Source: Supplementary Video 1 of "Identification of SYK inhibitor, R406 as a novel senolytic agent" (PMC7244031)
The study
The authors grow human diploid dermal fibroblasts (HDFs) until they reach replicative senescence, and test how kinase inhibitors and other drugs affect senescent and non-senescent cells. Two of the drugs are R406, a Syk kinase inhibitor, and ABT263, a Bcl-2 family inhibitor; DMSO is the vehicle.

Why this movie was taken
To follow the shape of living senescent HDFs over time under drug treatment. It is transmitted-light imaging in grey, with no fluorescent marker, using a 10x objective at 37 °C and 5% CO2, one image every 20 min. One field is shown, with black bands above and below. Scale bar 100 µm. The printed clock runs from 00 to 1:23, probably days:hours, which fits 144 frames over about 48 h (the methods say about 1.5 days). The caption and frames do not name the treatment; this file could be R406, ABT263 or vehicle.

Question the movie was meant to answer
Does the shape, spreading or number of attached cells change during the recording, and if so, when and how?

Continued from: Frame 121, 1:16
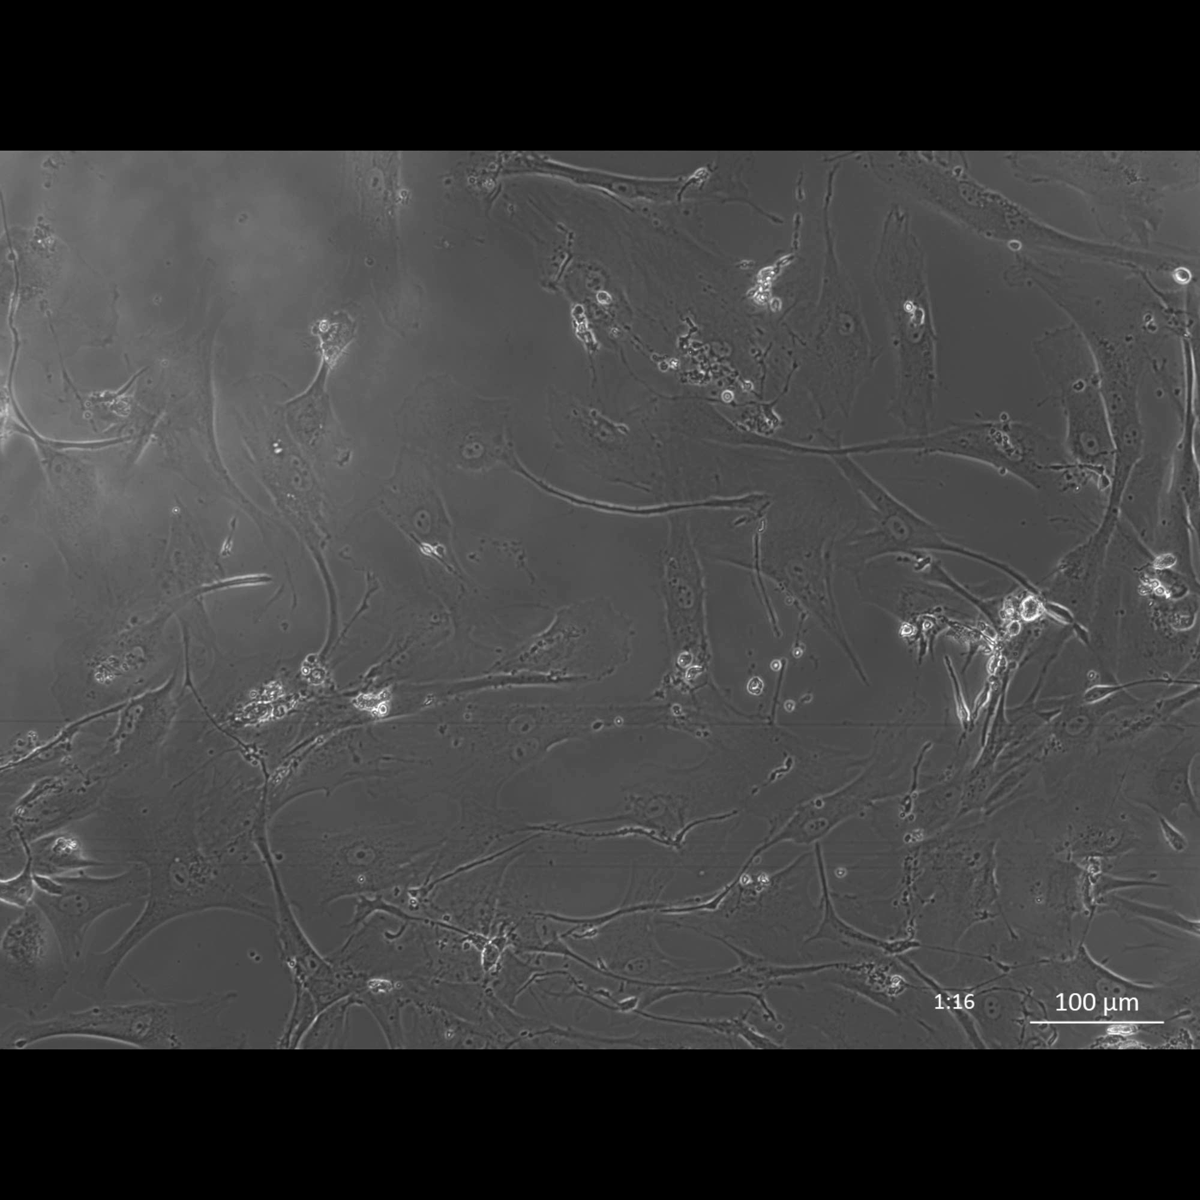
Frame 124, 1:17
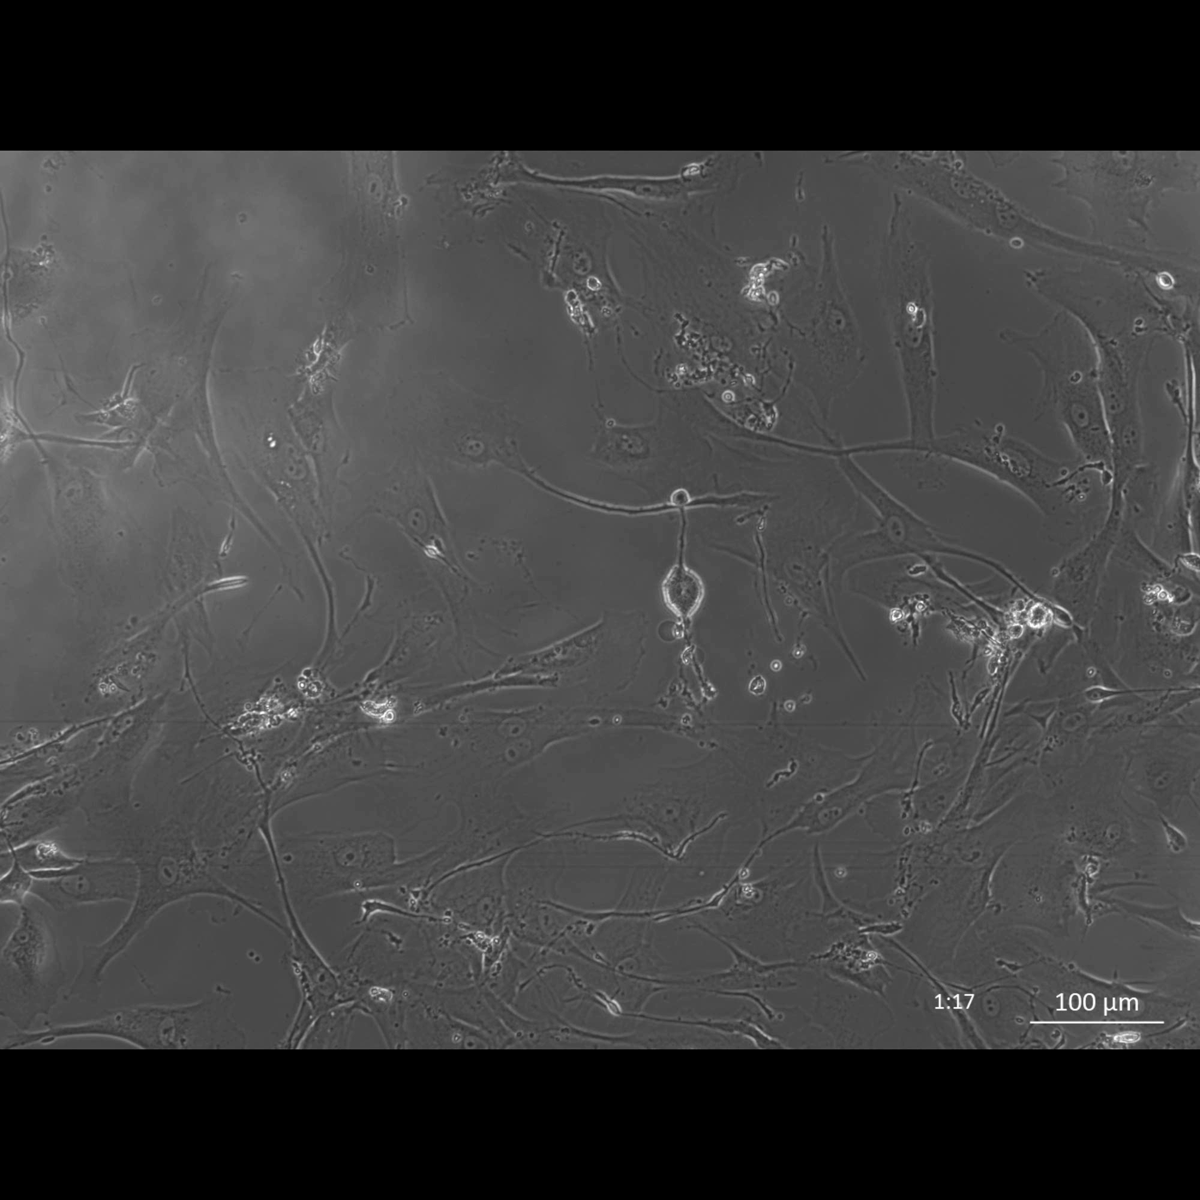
A central fibroblast rounds up over about an hour, much as the early cell did before it re-spread. It first narrows slightly and its lower tail becomes more distinct, with its nucleus and nucleoli still clear. In the next 20 min it draws into a thick, refractile spindle in which no nucleus can be outlined, and in the last 20 min it compacts to a body about 30 by 45 µm, its tail shortened to a beaded remnant. A thread ending in a knob at the long process above still holds it. Actomyosin recoil fits, but so does mitotic rounding, in which adhesions shrink, retraction fibres stay and the nuclear envelope breaks down; thickness alone could also hide the nucleus. The thin-walled bubble below it lies on one of two small refractile bodies, remnants of the small cell that rounded at 1:08, so it is not a bleb of this cell.

Other cells diverge: just above, a fibroblast flattens until its nucleus is clear, and the cell with the jagged lamella at upper right extends a broad margin sideways. In the left-central group, a ruffled lamella instead narrows to a point. The forked strand at right shortens and fragments. Loss is still neither synchronous nor widespread.

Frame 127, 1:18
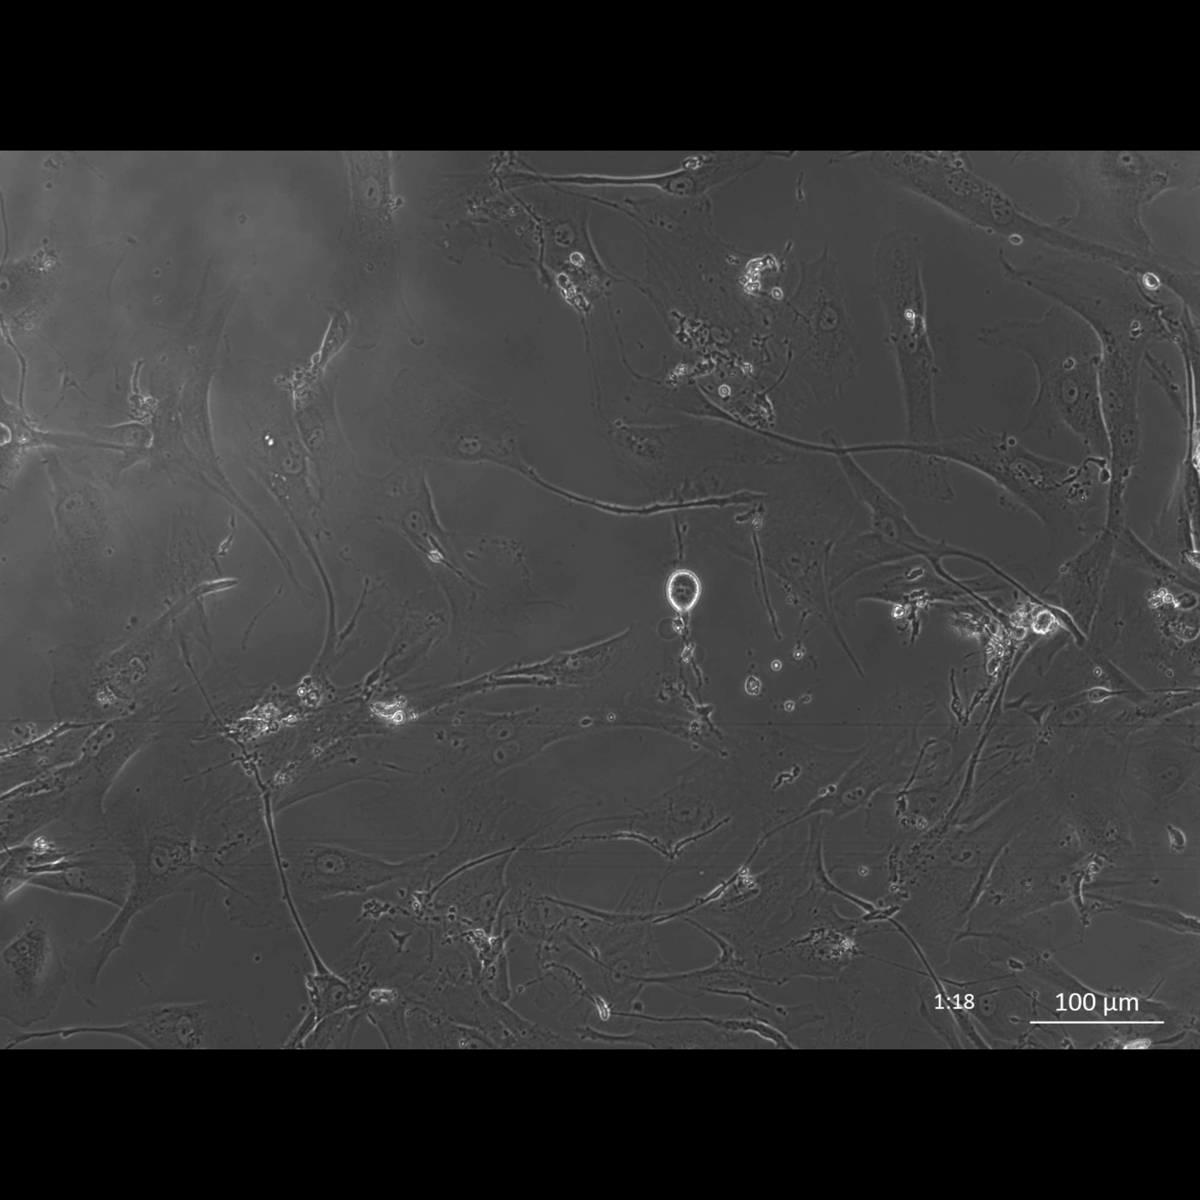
The central fibroblast finishes rounding, and its interior now looks like that of a cell in mitosis. The knob on its upper thread flattens into a small peak within 20 min, and by 40 min the thread no longer reaches the long process, leaving only a faint stub. The body shrinks to a smooth, refractile oval about 25 by 33 µm but barely shifts, so its lower attachments probably now carry it. No nuclear outline is visible, and by the end a dark bar lies across its middle, as expected for chromosomes aligned at a metaphase plate. Simple recoil or early death would not explain that bar, although without a DNA marker it remains an inference. The small bodies below keep their thin-walled bubbles, which belong to older remnants and say nothing about this cell.

Adhesion still works nearby. The upright fibroblast at upper right loses its pointed upper process and becomes broad and blunt, and the bright junction at the lower-left edge opens into a flat, concave-edged sheet. At upper left, a spiky ruffle condenses into granules within 20 min, while the granular cluster beside it extends a short process. I see no coordinated detachment.

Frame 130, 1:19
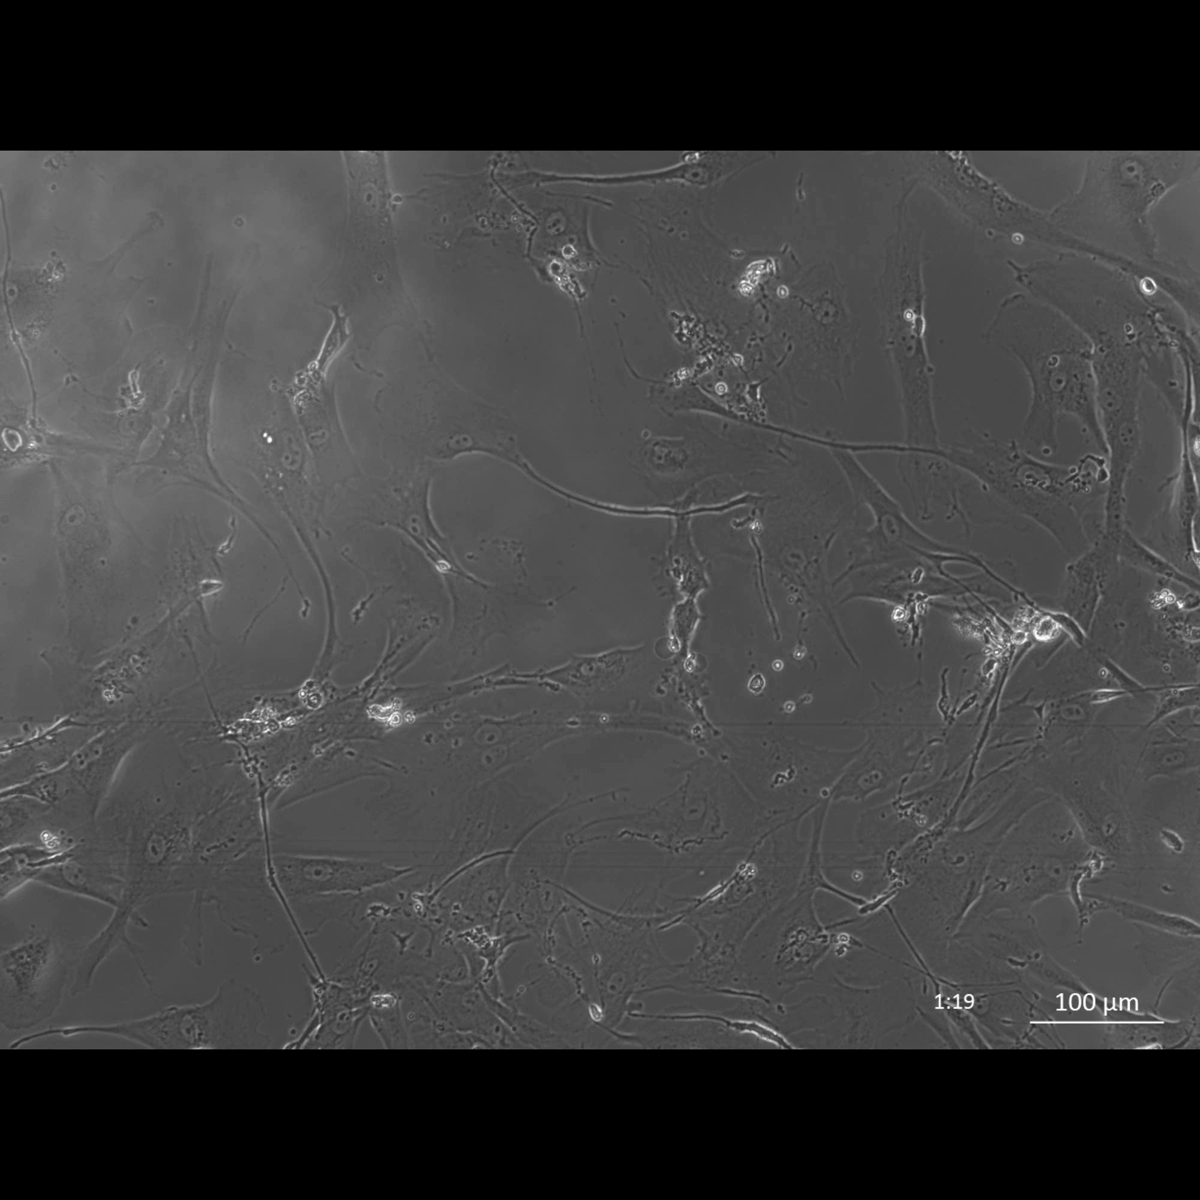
The central fibroblast very probably divides. For the first 20 min it stays a smooth oval with a sharp dark bar across its middle, like a metaphase plate. In the next 20 min it becomes two refractile lobes joined at a waist, the split running along the plane of the bar, and both lobes are covered in small blebs. In the last 20 min the blebs subside and the two flatten as thin segments, aligned with the old upper and lower tethers, still narrow at the waist. A plate, a furrow in its plane and transient blebbing make up the sequence expected of anaphase and cytokinesis, followed by spreading back along retraction fibres. The rounded phase lasted about 80–100 min. Recoil would not predict the plate, and apoptosis would not predict such prompt re-spreading.

At least this cell was therefore probably not senescent. That is plausible, since late-passage cultures can be mixed: in old MRC-5 fibroblasts, about 85% of cells were SA-β-Gal positive [PMC4274099]. Two daughter nuclei are not yet clear, so division is not proven.

Elsewhere, the taut band at the left edge flattens, and the kinked process in the lower centre fades into a beaded line, probably after losing tension. Most other cells stay attached.

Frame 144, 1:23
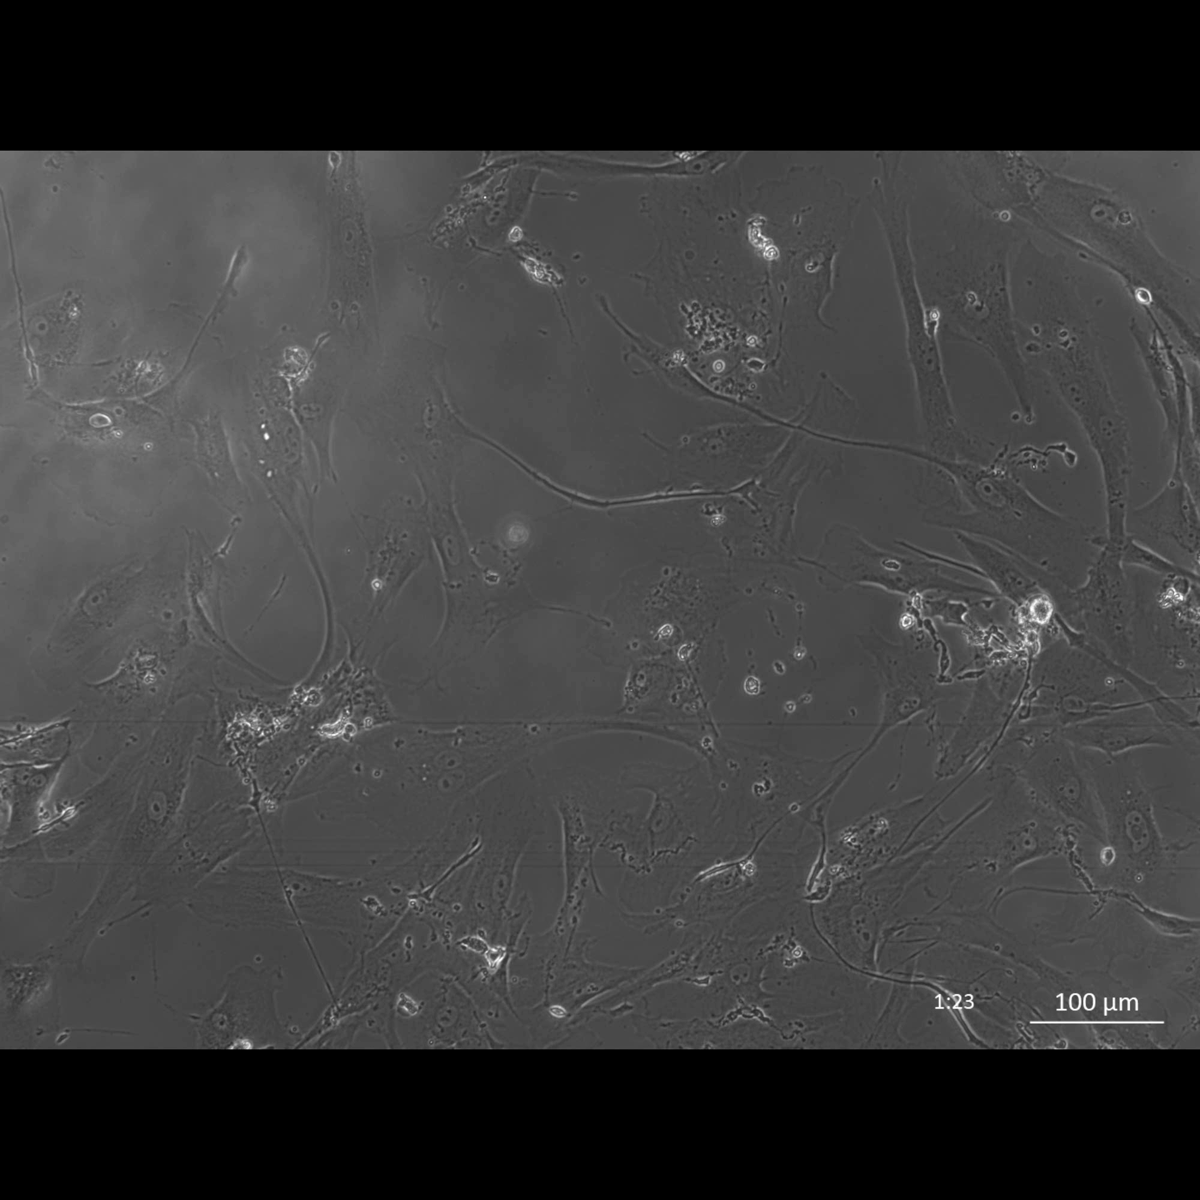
The fibroblasts end as they began: attached, motile and changing shape one by one. At upper right, the spread cell with the clear nucleus narrows over about 3 h, and its pointed tail then comes free of the granular cell below. A second spindle pulls its body toward the long-rounded sphere, leaving a straight, rod-like remnant, so probably rear adhesions failed under actomyosin tension. The granular cell's dense material becomes a strand beside its now clear nucleus, probably shed or left behind.

The two segments of the cell that divided, or appeared to, flatten within about 20–40 min. A straight boundary lies across them at about 1:20, as between two touching daughters, and thin lamellae then spread around a granular centre. Two nuclei are never resolved, and a granular neighbour moves in beneath, so the daughters cannot be followed, but division still fits best.

The two long-rounded bodies never re-spread and are probably dead yet still held. One blurred sphere appears to float, its origin unknown. Over the recording, local loss is likely but mass detachment is not evident. That argues against strong, widespread killing here, without identifying the treatment.

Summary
Fibroblast shape reflects actin-driven protrusion, actomyosin tension and integrin adhesions that either hold or fail. In this movie these forces shifted cell by cell, with no shared onset. From clock 01, single cells thinned and then recoiled within 20 min. By clock 04 the first had re-spread, so rounding was often reversible. Through clocks 10–20, broad sheets became arcs and spindles, tails let go, and cells crossed the field borders. By clock 22 two cells had rounded, one of them with clear blebbing; neither re-spread and both were probably dead, yet neighbours held them and seemed to drag one. From about 1:05 to 1:11 a thick cord beside the right-hand body formed, shortened and gave way. A small central cell rounded and fragmented at 1:08, and a cell at top centre collapsed into a beaded cluster at 1:14. A central cell rounded at 1:16–1:17, showed a plate-like bar, and split into two flattening segments at 1:18–1:19, very probably by division. At 1:23 most cells remained attached, many elongated and some broad, among more granular remnants than at the start.

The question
Partly answered. Shape and spreading change throughout, asynchronously and often reversibly: compare the broad cells at 00 with the spindles and stretched processes at 16 and 1:04, and the mix at 1:23. Cells were not counted, but the share of the field with cell texture shows no collapse: it rises from about 26% to 41% by 1:04 and is still about 37% at the end. That measure also reflects contrast and shape, so modest loss could be hidden. Bright, refractile material grows from about 2,600 to 4,300 µm², consistent with limited death or shed material. The paper's two companion movies, whose treatments are not printed either, look different. In one, many cells across the field round by clocks 02–04 and the textured share falls from about 24% to 14%. In the other, bright clumps grow to about 6,500 µm². The present movie therefore argues against rapid, widespread detachment and looks mildest of the three, so vehicle is a reasonable guess, not a finding. In other work, ABT263 triggered intrinsic apoptosis in replicatively senescent dermal fibroblasts [PMC9440251]; only scattered cells here look apoptotic.

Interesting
First, a central cell very probably divided (1:16–1:19) in a supposedly arrested culture: its nucleus vanished from view, a bar formed across the oval, and the cell split in that plane and re-spread. My confidence is high for division, moderate for what it says about the culture. Old fibroblast cultures can keep a non-senescent fraction; about 85% SA-β-Gal positive cells were reported for late MRC-5 [PMC4274099]. Labelled histone imaged every few minutes, with EdU and p21 or SA-β-gal staining afterwards, would confirm it and give the fraction still cycling.

Second, two bodies stayed compact for about a day among motile neighbours, and one living cell drew loose bright bodies onto itself. Dead cells may persist through adhesion or incomplete clearance, so attached-cell counts could miss death. I am confident that they persist, and fairly confident that the one that blebbed is dead. Annexin V, a caspase-3/7 reporter and a membrane-impermeant dye would test death; labelled neighbours would show whether any engulf them.

Third, withdrawing cells left straight rods and beaded threads. Weak rear release could shed membrane, perhaps including migrasomes, which form as local swellings of retraction fibres [PMC9950420]. I am moderately confident that the rods are remnants, and the migrasome idea is a guess. Membrane and tetraspanin-4 labels, with paxillin imaging and mild ROCK inhibition in non-senescent and senescent HDFs, would test it.

